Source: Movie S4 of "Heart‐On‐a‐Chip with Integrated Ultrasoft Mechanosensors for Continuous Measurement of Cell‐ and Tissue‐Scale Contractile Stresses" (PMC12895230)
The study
The authors grow small engineered heart tissues from neonatal rat ventricular heart muscle cells in a fibrin/Geltrex gel, in a silicone (PDMS) chip where each tissue is held between two flexible pillars. They vary the fibrin concentration and measure mechanical activity of the whole tissue from pillar movement, and local stresses from soft embedded beads.

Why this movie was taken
It is one of three matching recordings (final fibrinogen 2.5, 5 and 10 mg/ml) used to compare contractility. This one is the 10 mg/ml tissue (F10) on day 7 of culture, with no drug or external pacing mentioned. It is a single bright-field view on an inverted microscope (5x objective), with no fluorescent marker; the tissue strip is anchored around the pillars, and pillar position is what the authors track. Scale bar 250 µm. No clock is printed, and the frame interval and playback speed are not stated.

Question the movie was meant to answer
Does the tissue, and the pillar holding it, move over time, and if so how much, how often and how regularly?

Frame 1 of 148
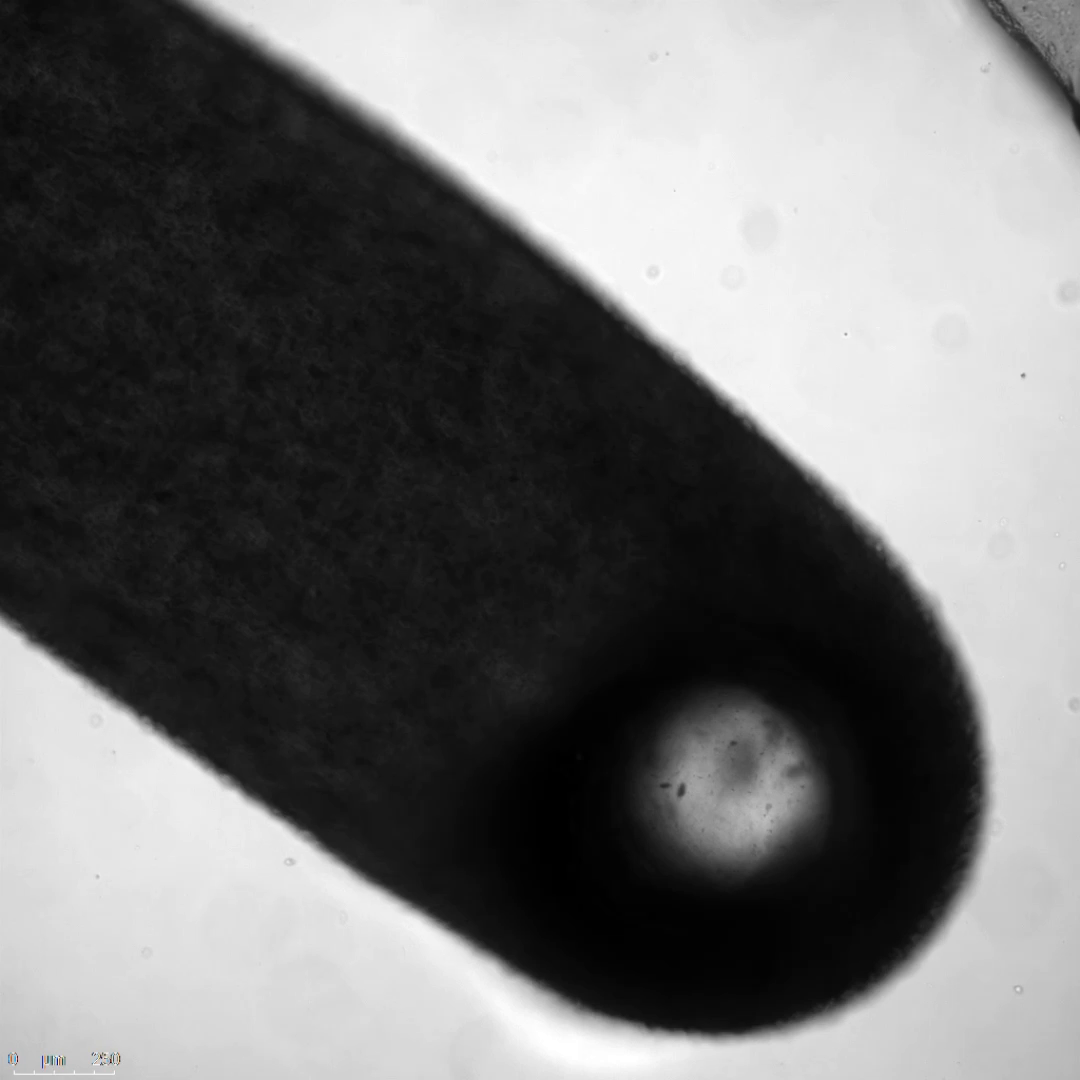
Neonatal rat ventricular heart muscle cells have become part of a compact muscle strip, about 1.5 mm wide here, that wraps around one flexible silicone pillar; the second pillar lies out of view. The strip blocks most of the transmitted light, which fits a thick, cell-rich tissue, and its smooth margins and close-fitting rounded end suggest that the cells have pulled the fibrin/Geltrex gel inward over seven days. The pillar shows as the clear disc enclosed by tissue.

In such tissues, an action potential opens calcium channels, calcium released from the sarcoplasmic reticulum lets myosin pull on actin, and gap junctions spread excitation so that cells shorten together. Each beat should draw the pillar toward the middle of the strip, and the pillar's elasticity should re-stretch the tissue as calcium is cleared. Non-muscle cells, usually present in these preparations, probably add steady tension. The dense 10 mg/ml fibrin carries load between cells but may also resist their shortening.

With no pacing mentioned, any beating would presumably be spontaneous. The strip is intact and anchored, but one frame cannot show whether it is resting or contracting, or how far the pillar is already bent. The pillar's position here is therefore only a starting reference, not a proven relaxed state.

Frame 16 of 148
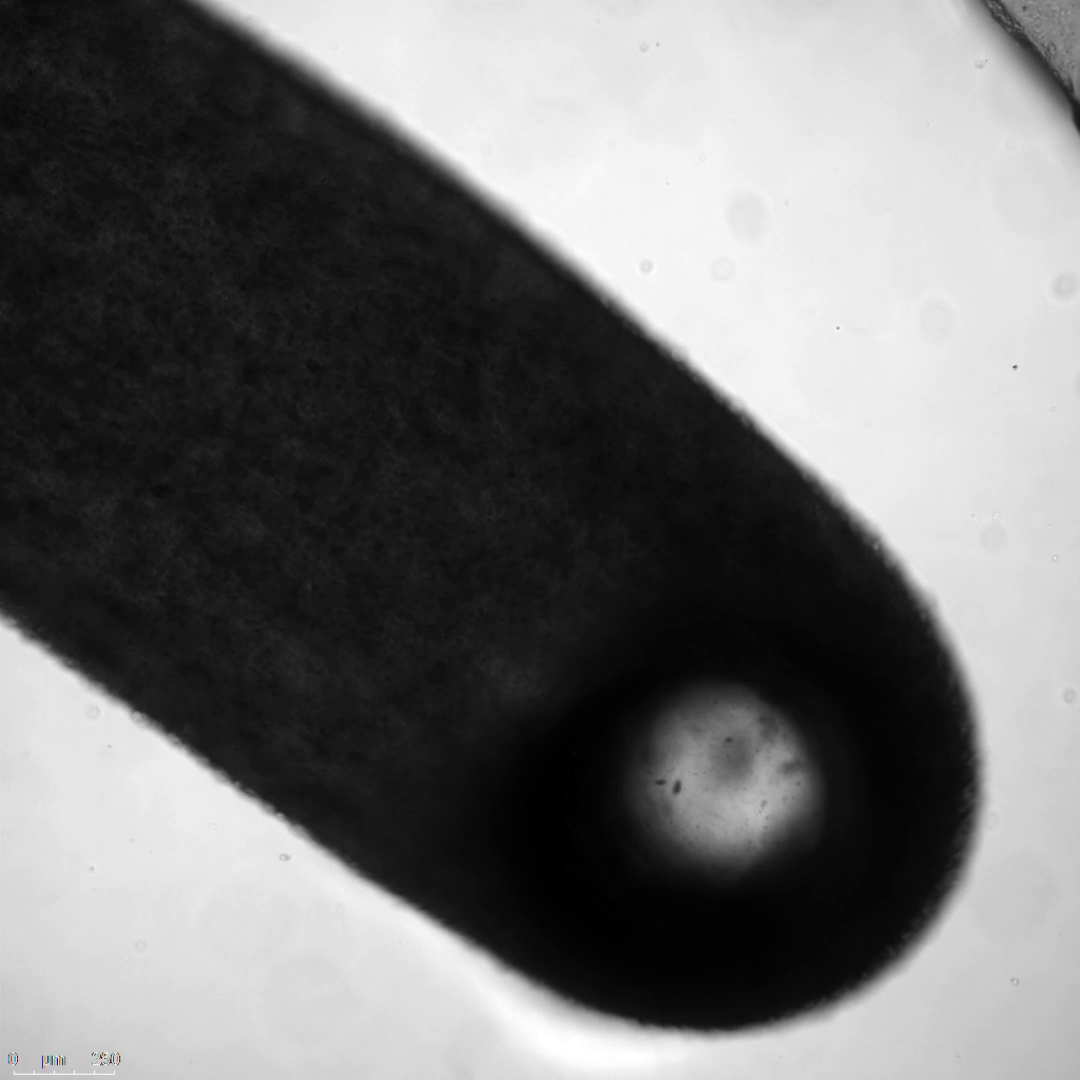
The heart muscle cells appear to have started a coordinated contraction. The pillar first creeps about 5 µm outward, ever more slowly, and is nearly still by frame 13. It then reverses, and by frame 16 it has been pulled about 20 µm toward the middle of the strip, with the rounded tissue end following. Texture in the body of the strip advances in the same one or two frames, while the chip wall in the corner stays put, which argues against a stage shift.

The sudden start fits an action potential spreading through coupled cells and triggering calcium release, rather than slow remodelling of the gel. The decelerating creep beforehand looks like the slow end of relaxation, so a beat probably finished just before the recording opened; slow recovery of the fibrin could also contribute. The position at frame 13 is therefore a better diastolic reference than frame 1, although steady resting tension may still bend the pillar there.

Particles in the medium were already drifting along the strip before the pull, so their motion is not evidence of shortening. The pillar has not yet returned, so neither the peak nor the rhythm can be judged.

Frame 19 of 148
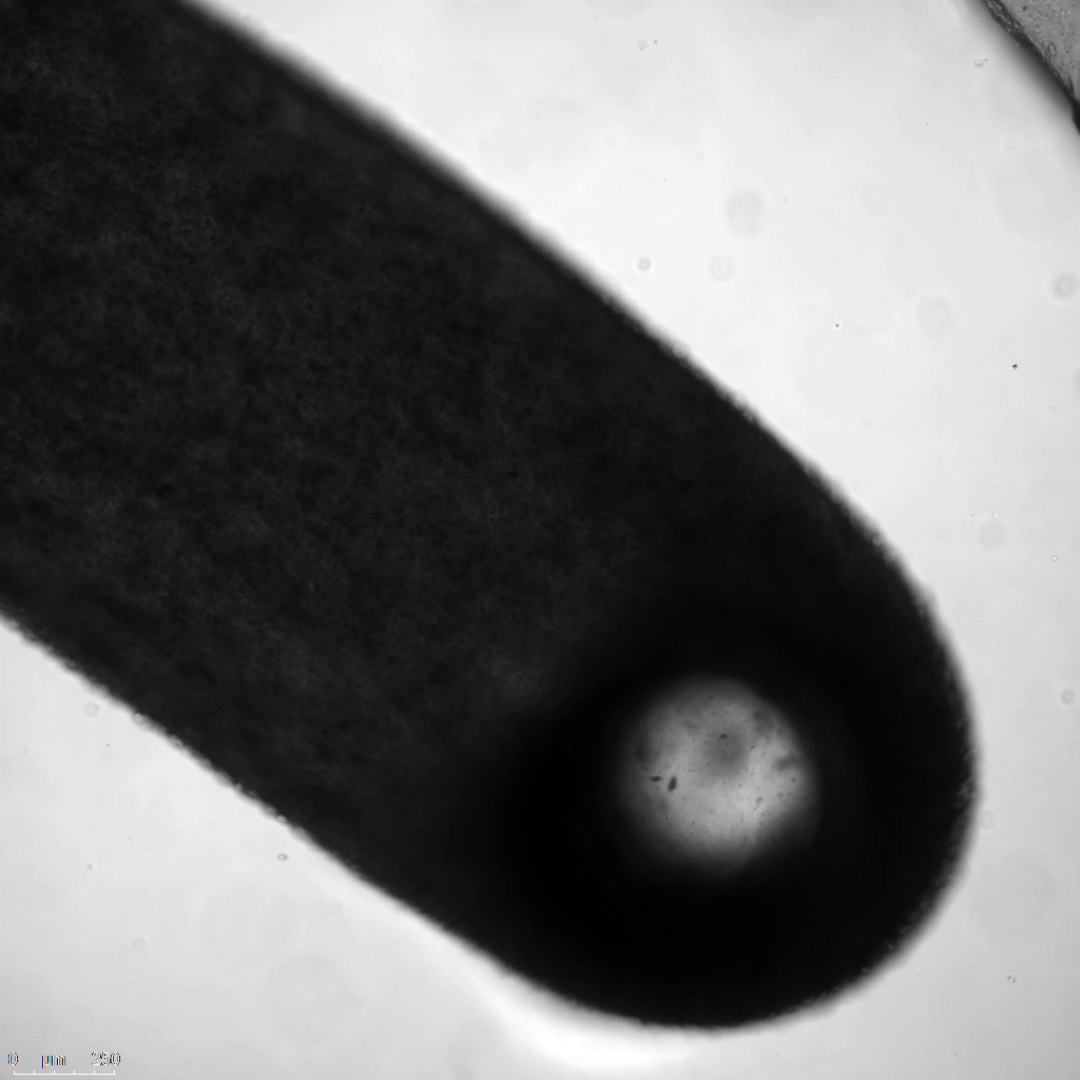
The heart muscle cells at the pillar end are still shortening, but the contraction is slowing and probably nearing its peak. They pull the pillar roughly another 15 µm toward the middle of the strip, about 35 µm from the resting position at frame 13. Two-thirds of this comes in the first frame step and the rest in the last; the step between shows no movement because the file repeats a frame there. The rounded tissue end moves inward with the pillar while the chip wall stays still.

This slowing is expected as the bent pillar pushes back harder and active tension comes close to balancing it. The stretching and squeezing of the dense fibrin probably adds resistance. The body of the strip farther from the pillar has already stopped advancing by about frame 17 and begun to drift back, so the calcium transient may be falling there first, though calcium is not visible.

The continued pull in one direction supports a single coordinated twitch rather than patchy, unsynchronised twitching. The pillar has not started back, so relaxation, the true peak and the rhythm remain unknown.

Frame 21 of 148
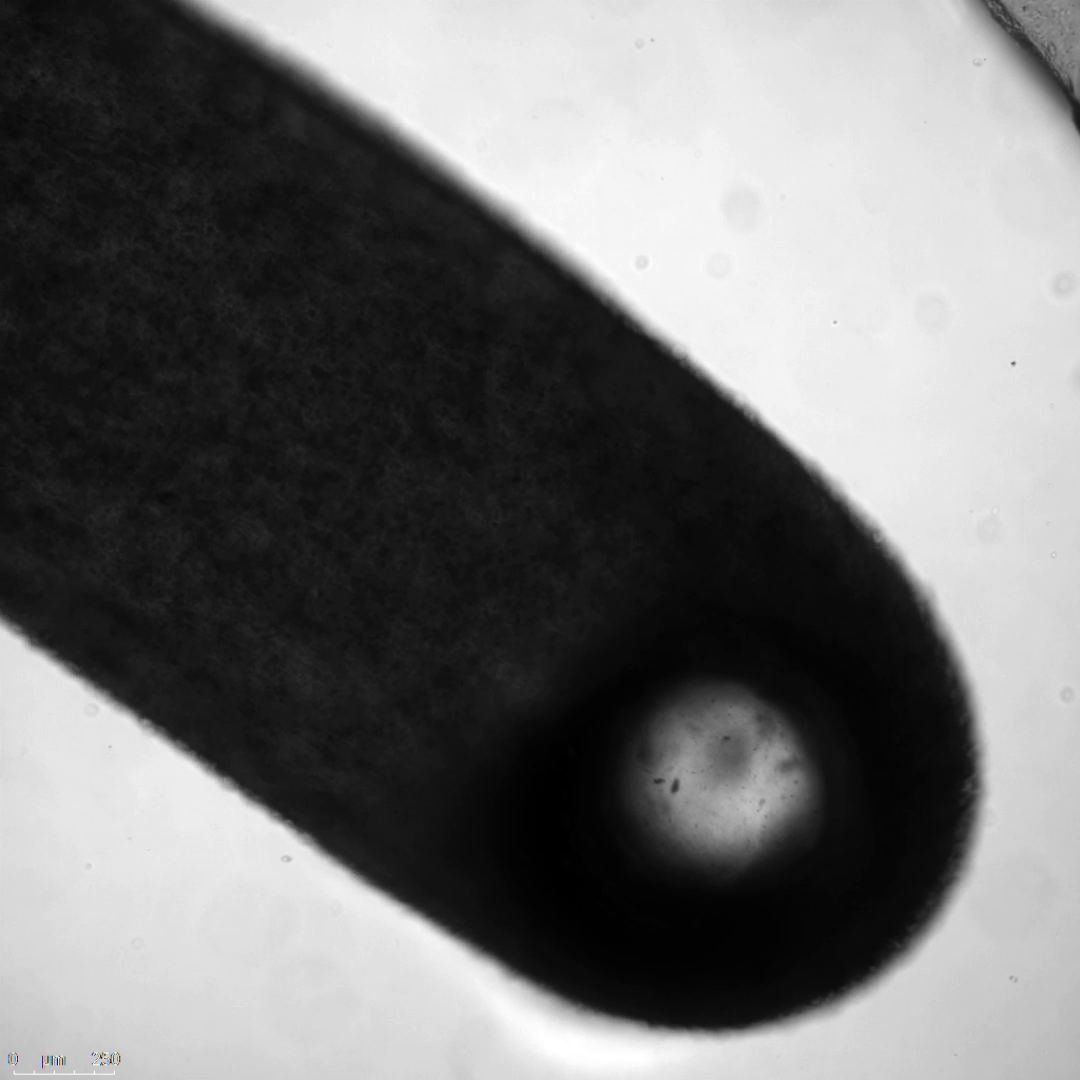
The heart muscle cells have begun to relax, so frame 19 was at or very near the peak of this twitch, with the pillar drawn about 35 µm inward from rest. The pillar moves only 2-3 µm in the next frame, then by frame 21 has moved back outward roughly 10 µm in total, a little under a third of the pull. The tissue end follows it while the chip wall stays still.

This slow-then-faster reversal is what falling active tension should produce: calcium is probably being pumped back into the sarcoplasmic reticulum and extruded from the cells, fewer myosin heads stay bound, and the bent pillar re-stretches the tissue. The body of the strip is already close to its resting position while the pillar is still about 25 µm from rest. The cells beside the pillar therefore probably stay shortened longest, although a slow recoil of the pillar against the dense fibrin could give the same lag.

Reversal along the same path supports a beat rather than lasting compaction. Full recovery and rhythm are still unknown.

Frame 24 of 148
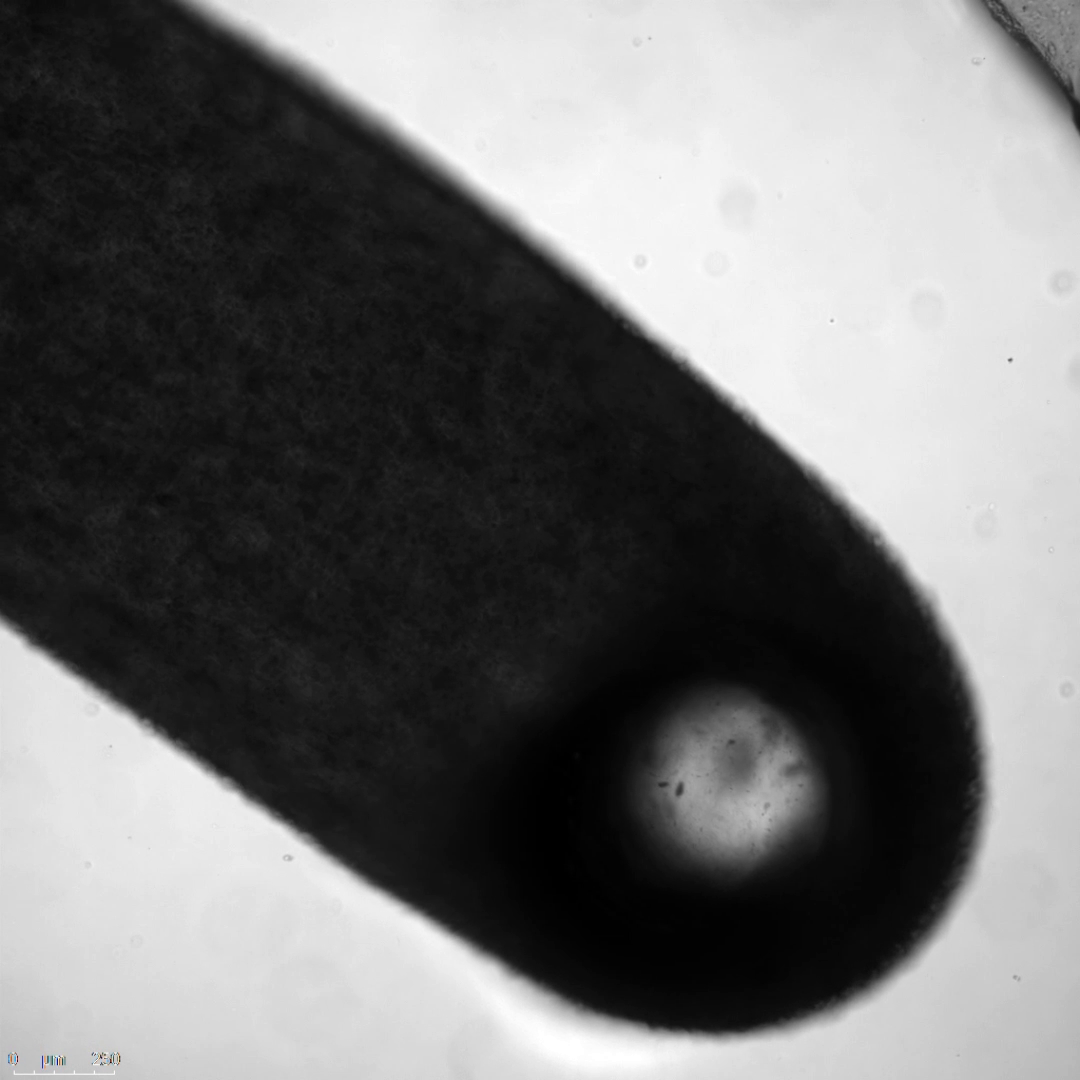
The heart muscle cells continue to relax, and the pillar has now recovered most of the distance it was pulled. It moves roughly another 15 µm outward, leaving it about 10 µm short of the resting position at frame 13. The return comes in two similar steps of about 8 and 7 µm, so the re-stretching has barely begun to slow. The rounded tissue end travels with the pillar while the chip wall stays still.

The pillar's elasticity is probably still pulling out shortened cells as calcium removal and cross-bridge detachment proceed. Its restoring force fades as it straightens, so a slower final phase would be expected, and remaining active tension or viscous drag from the dense fibrin could each prolong it; pillar position alone cannot separate them. The body of the strip is already at rest, so the remaining lengthening appears confined to the pillar end.

The recovery so far strengthens the reading of one reversible, coordinated twitch. Return to the full baseline and the interval to any next beat remain to be seen.

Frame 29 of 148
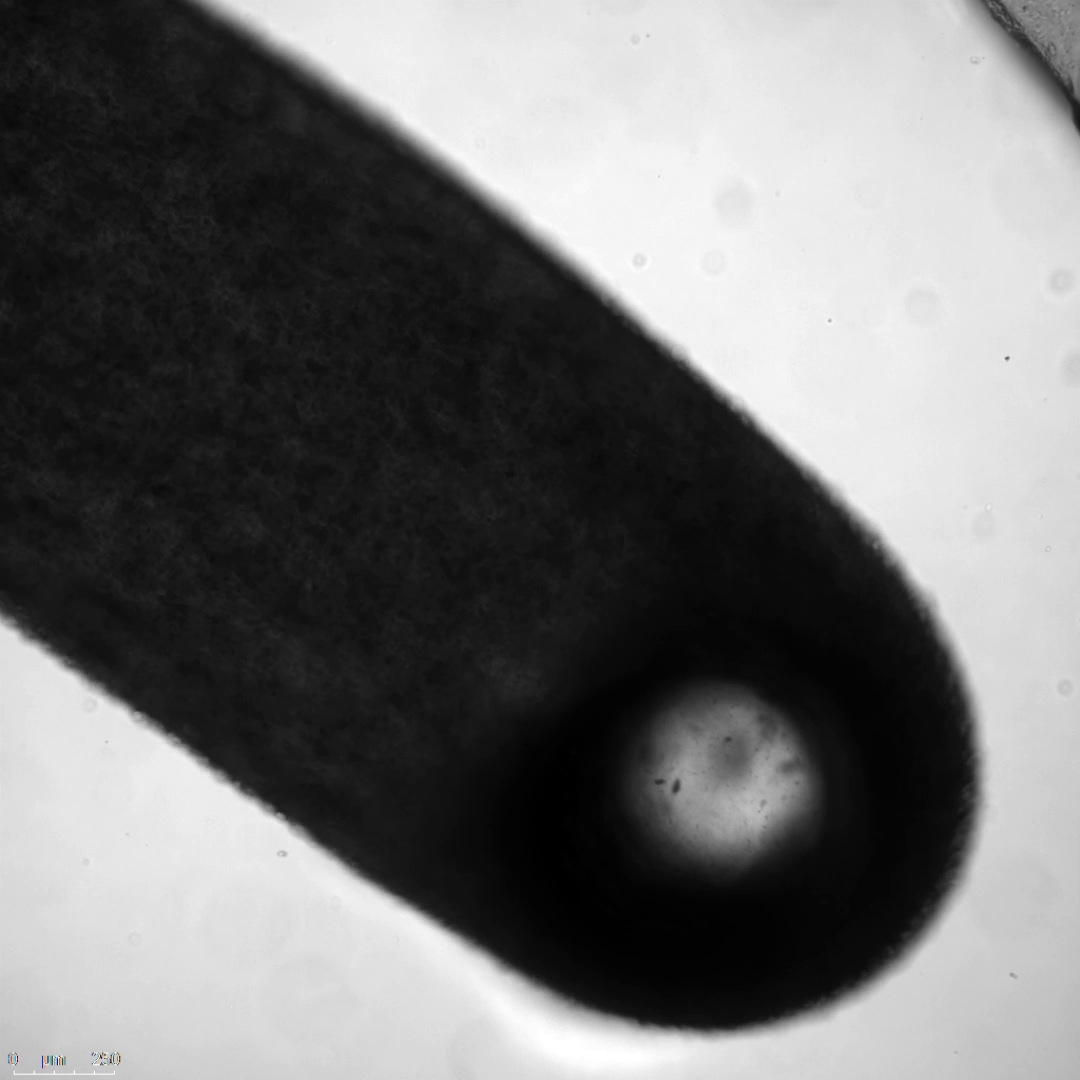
The heart muscle cells start a second contraction before they have fully relaxed from the first. The pillar moves about 5 µm farther outward by frame 26, its return just slowing, then reverses at frame 27 without any rest. By frame 29 it has been drawn about 18 µm back toward the middle of the strip, with the rounded tissue end following and the chip wall fixed.

This abrupt pull along the same path fits a new action potential and calcium release better than fluctuating leftover tension. The two onsets, near frames 14 and 27, lie about 12-13 frames apart, a first hint of spontaneous beating, though one interval cannot establish regularity or give a rate without a frame time.

The pillar restarts about 5 µm short of the resting position it held before the first beat. Because the new pull cut into a return that was still under way, incomplete relaxation is the simplest explanation; remaining cytosolic calcium and slow viscous recovery of the dense fibrin could both lie behind it.

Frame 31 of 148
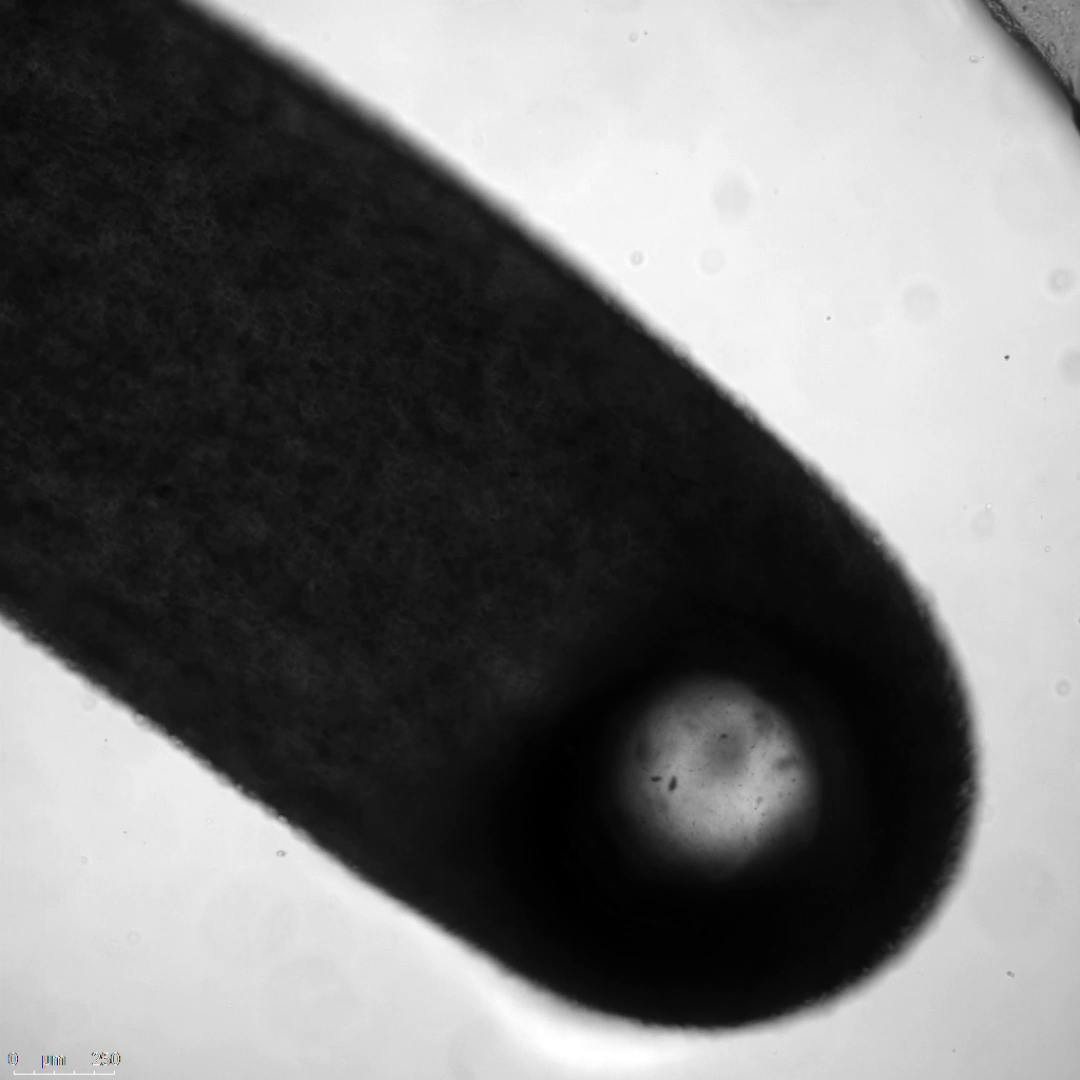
The heart muscle cells carry on with the second contraction, adding roughly another 12 µm of pillar movement toward the middle of the strip, with no sign yet of relaxation. The first frame step is about 8-9 µm and the second about 3 µm, so shortening is slowing. The rounded tissue end follows while the chip wall stays fixed, confirming that the pull since frame 27 is a real second beat rather than a flicker in resting tension.

Cross-bridges are probably close to the point where the bent pillar and stretched matrix balance them. The pillar is now about 30 µm from where this beat began, less than the roughly 35 µm of the first, but it started about 5 µm nearer mid-strip. Its actual position is therefore within about 1 µm of the first peak, so the tissue already holds the pillar at almost the same bend. The similar direction and progressive pull suggest that excitation is again recruiting the coupled tissue in a coordinated way, though excitation itself is not visible here.

